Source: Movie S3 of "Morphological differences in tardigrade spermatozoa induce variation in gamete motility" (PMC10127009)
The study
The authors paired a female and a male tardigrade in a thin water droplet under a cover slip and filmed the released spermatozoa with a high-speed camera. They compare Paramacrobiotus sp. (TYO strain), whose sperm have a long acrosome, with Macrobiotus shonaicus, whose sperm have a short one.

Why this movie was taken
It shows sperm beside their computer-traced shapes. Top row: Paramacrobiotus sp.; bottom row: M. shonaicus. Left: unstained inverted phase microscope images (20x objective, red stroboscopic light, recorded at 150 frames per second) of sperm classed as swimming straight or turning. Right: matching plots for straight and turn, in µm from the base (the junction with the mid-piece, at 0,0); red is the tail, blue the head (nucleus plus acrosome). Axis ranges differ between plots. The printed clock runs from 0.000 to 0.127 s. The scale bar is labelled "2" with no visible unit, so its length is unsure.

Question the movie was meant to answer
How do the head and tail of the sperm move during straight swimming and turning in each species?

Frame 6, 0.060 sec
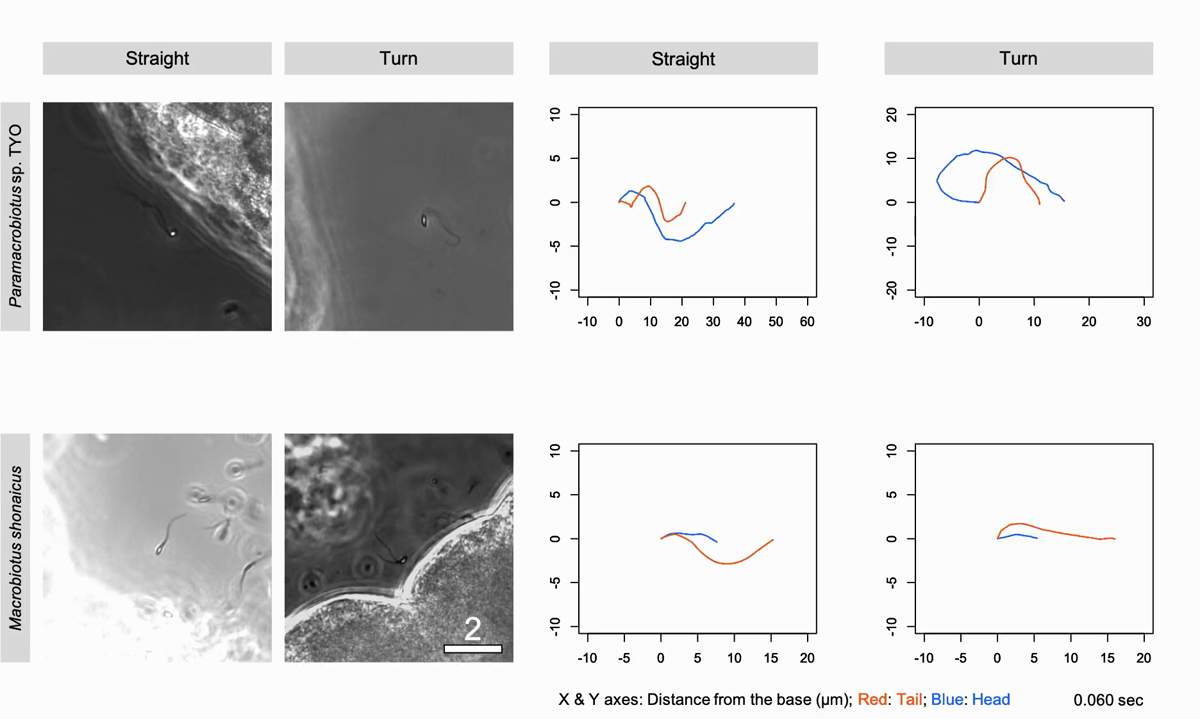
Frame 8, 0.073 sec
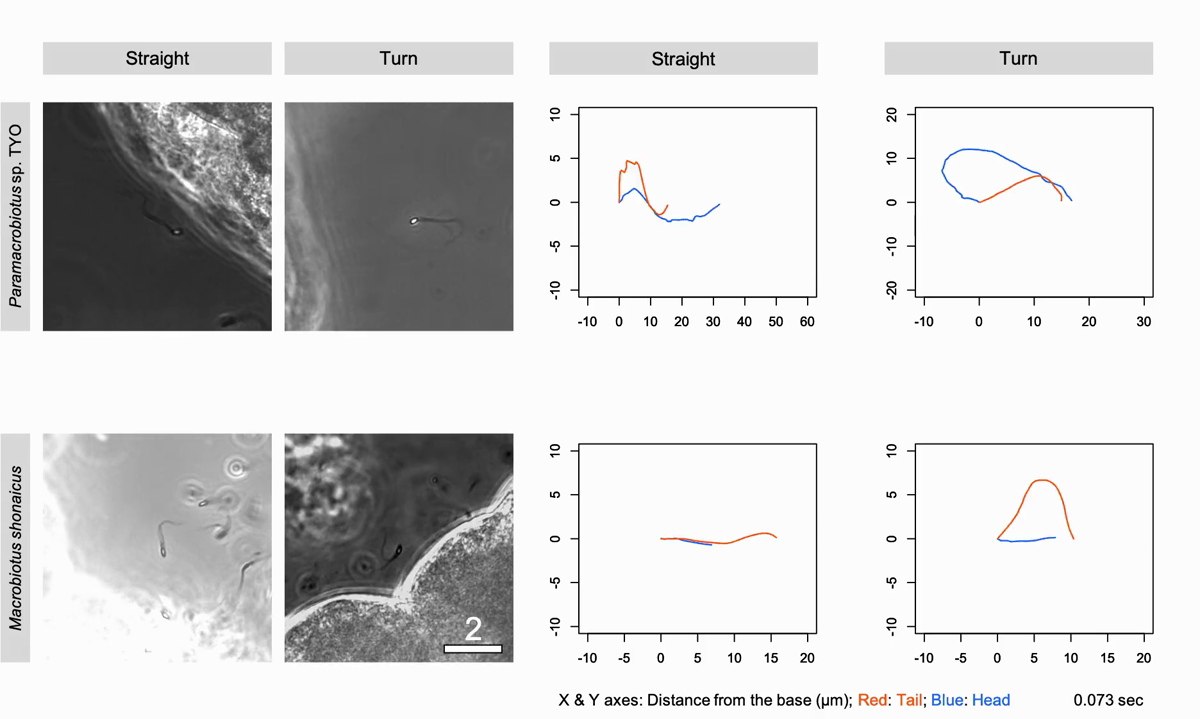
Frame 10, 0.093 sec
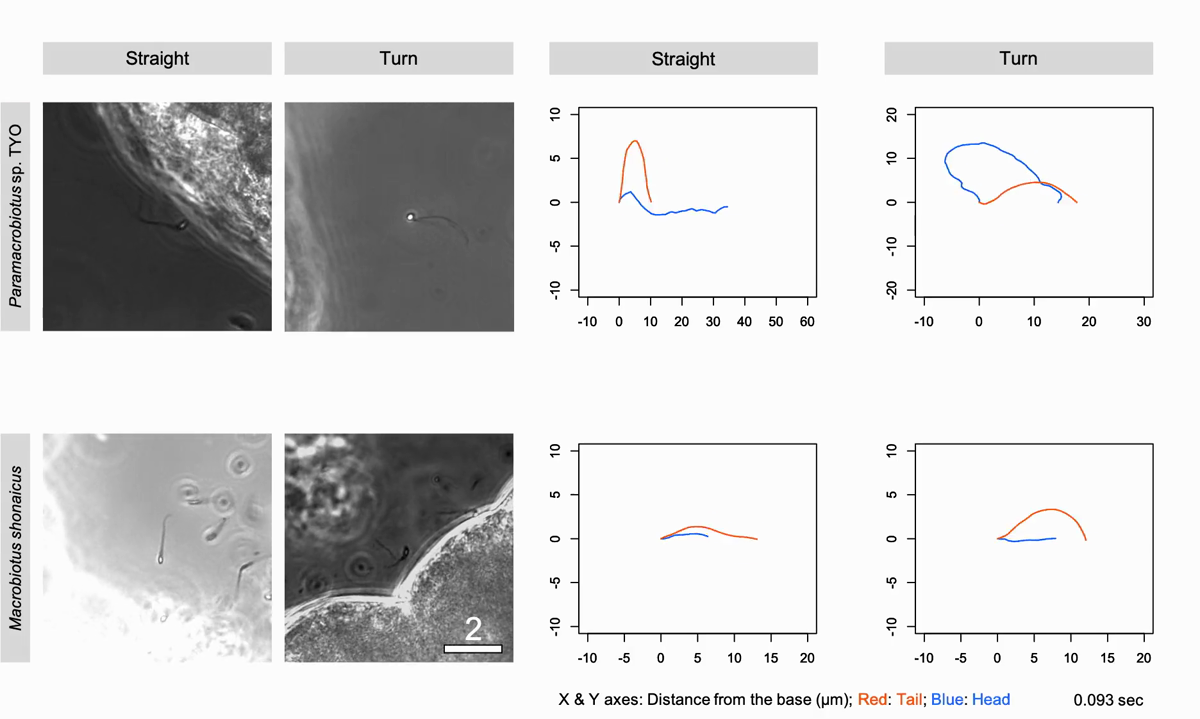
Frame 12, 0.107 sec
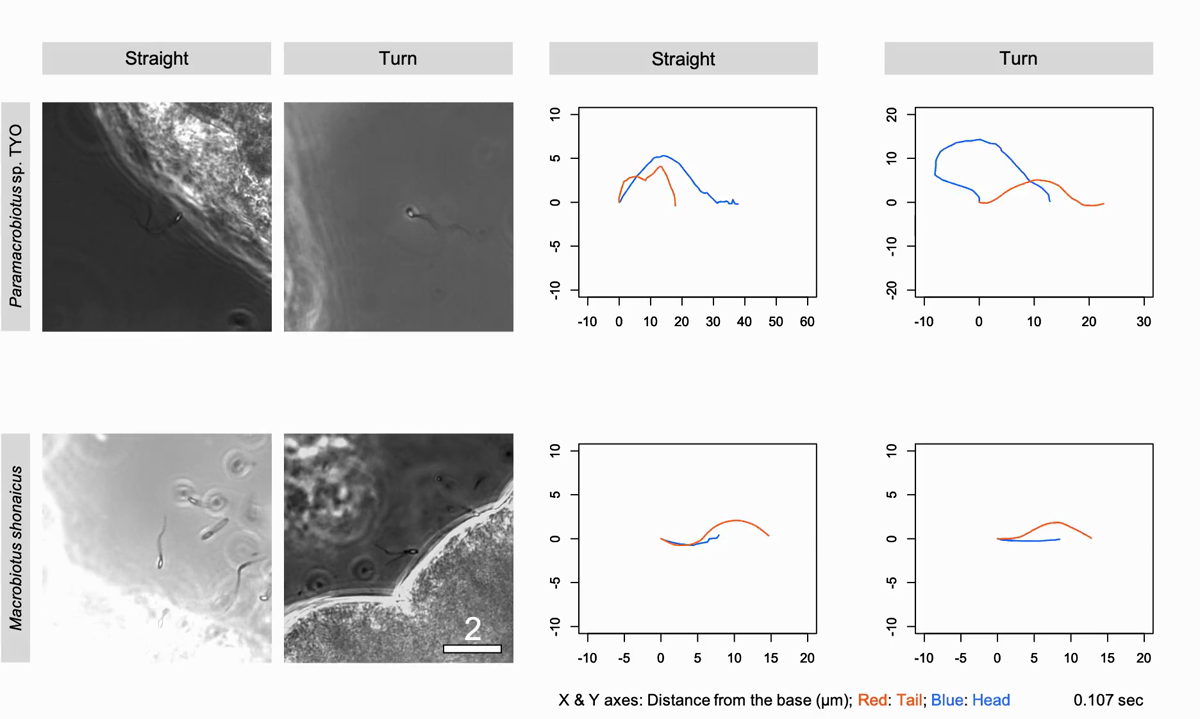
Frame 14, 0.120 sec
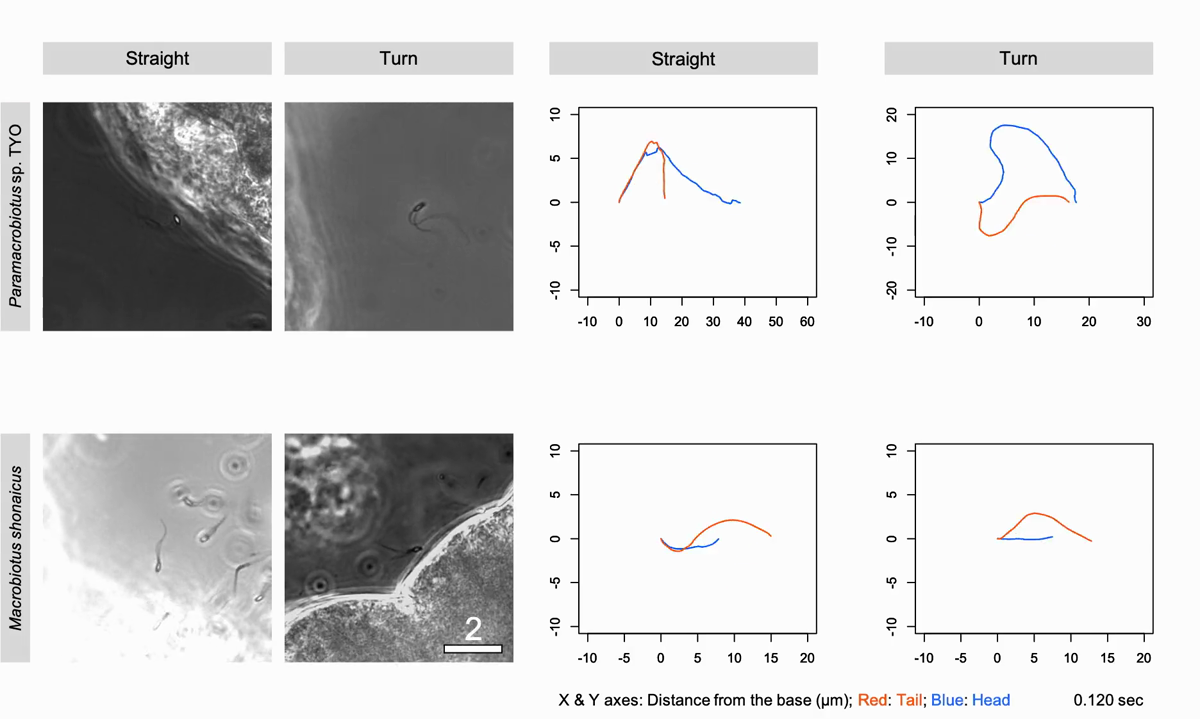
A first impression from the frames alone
The tail changes from two-sided to one-sided bends while the cell is still classed as swimming straight. Seen: troughs dominate at 0.027–0.047 s, crest and trough coexist at 0.053–0.060 s, and from 0.073 s every main tail bend lies on one side, reaching about 7–8 µm. Similar shapes return after about three frames. Established: persistent bend asymmetry commonly curves the path of flagellated cells. Inference: drag on the long trailing head, rolling of the cell or a nearby surface may cancel the turning effect, or this may be the start of a turn cut off by the end of the clip. Asymmetry alone therefore may not separate straight from turn in this species. Sampling could still hide the opposite bend.

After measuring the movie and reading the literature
A "straight" tardigrade sperm briefly bends one way
In one of one clip labelled straight swimming for this species, the traced tail bends to one side only for the last seven of 15 frames, while the cell swings out and back beside an animal; the cause was not tested.

What could not be tested comes first. There is one Paramacrobiotus Straight cell, in 15 frames, with no second recording to repeat it. Tail and head were not separated in the raw image, and overlaying the tracings on the images failed to validate them. Roll, distance to the animal and cause were not measured.

In the tracing, the tail leans to one side in frames 2-4, is mixed in 5-8 and lies wholly on the other side in 7 of 7 frames 9-15. Three-frame means, about one beat, rise from about -10 to between +54 and +59 um2 in 5 of 5 overlapping windows. At about 50 Hz and 150 frames per second a simple symmetric wave would cancel in that mean, so sampling is an unlikely cause. The traced head also changes side, in 6 of 7 late frames. A tracing-free measure of head and tail together changes side too, crossing at about frame 9 or 10, but it contradicts the tail trace at frames 1 and 8. It therefore supports a bend of the whole cell more than a tail-only switch. Frame 1 is positive again, so the first reader's "two-sided to one-sided" is only partly right.

The cell does not go straight in these 0.13 seconds. Its axis swings from -22 to -39 and back to -19 degrees, and it ends about 2 um from its start. An out-and-back yaw accompanied by a mean bend is the best reading, at about 45%. Bend, axis and path share the same mid-piece positions, so their agreement is weaker than it looks. Fig. 3 shows a kinked but roughly straight longer track, which argues against a sustained turn.

Roll is possible. A bright, broad mid-piece precedes 2 of 2 late tail sign changes, as in rolling mouse sperm. But Turn frames 1 and 5 are bright without a flip, and the Turn head stays on one side in 15 of 15 frames while its tail flips, which argues against whole-cell roll there.

Comparators are one clip each. Tail side is positive in 14 of 15 frames in M. shonaicus Turn, 13 of 15 in Paramacrobiotus Turn, and 7 of 15 in M. shonaicus Straight, where a run of four positive frames also occurs. They hint at a link between one-sidedness and turning but do not establish it.

The paper overlays the waveforms without time order and pools curvature by variance. Asymmetric beating with a straight average path is known in other sperm. What remains is an unreported detail in one cell.

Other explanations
Roll of an asymmetric cell, about 20%; no roll measurement exists. For: mid-piece saturated in frames 3-6 (minor axis 3.1-5.2 px, against 1.1-2.1 in frames 1, 2 and 8-12) before the switch; in the Turn clip it is bright and broad in frames 8, 10 and 11 before the tail sign change at 14-15. That is 2 of 2 late sign changes. Against: in the Turn clip the head does not flip with the tail (15 of 15 on one side), which a whole-cell roll should cause; Turn frames 1 and 5 are also bright (124 and 150 above background) with no flip following; the Straight tail sign change between frames 1 and 2 falls in a sampling gap; tilt or focus alone gives the same look.
Contact with or drag near the animal, about 15%: the mid-piece is close to the bright edge in frames 1-2 and again in 9-15. Distance was not measured, and the early approach has the opposite bend from frame 2.
Tracing error or wrong side in some frames, about 10%: the overlay test failed; the head-plus-tail image measure argues against a pure artefact.
Sampling, about 5%: for a beat near 50 Hz (inferred from the three-frame recurrence and the paper's mean) a symmetric fundamental cancels over three frames. A third harmonic would not, and the beat of this cell was not measured separately.
Other, about 5%.

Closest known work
Nearest: PMC4354980 (opened, passages). Mouse sperm roll so that an asymmetric beat gives a linear averaged path; non-rolling ones circle; roll transitions show near-straight waves and a bright head. Same: one-sided bending under a roughly straight long track, bright body near a flip. Differs: species, mid-piece-first swimming with a trailing head, and roll untested here. Left as new: only the description in one tardigrade cell.
PMC10127009 (source, opened): same cell, waveforms overlaid, no analysis of side.
PMC5636881 (opened, passages): squid sperm turns use a bent-cane shape, asymmetric waves, then overshoot; pH-triggered.
PMC8387022 (opened, abstract passage only): rolling lets bovine sperm progress with an asymmetric beat.
PMC8249298, PMC5680276, PMC11809349: search abstracts only, not opened.
Two tardigrade searches gave only the source paper as relevant.

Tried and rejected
Overlay of traces on images to fix scale, mirror and timing: three attempts, none validated the traces; head traces failed to extract in frames 8 and 14. By eye, the L-shape in images 10 and 13 matches the traced U only loosely. Matching my track to Fig. 3 by eye failed. Repetition in S1 not testable. Mid-piece brightness in Straight frames 13-15 rejected because of the animal's halo. My earlier wordings that the raw image independently confirms the tail change, that contact comes only late, and that M. shonaicus Straight simply alternates were too strong and are withdrawn.

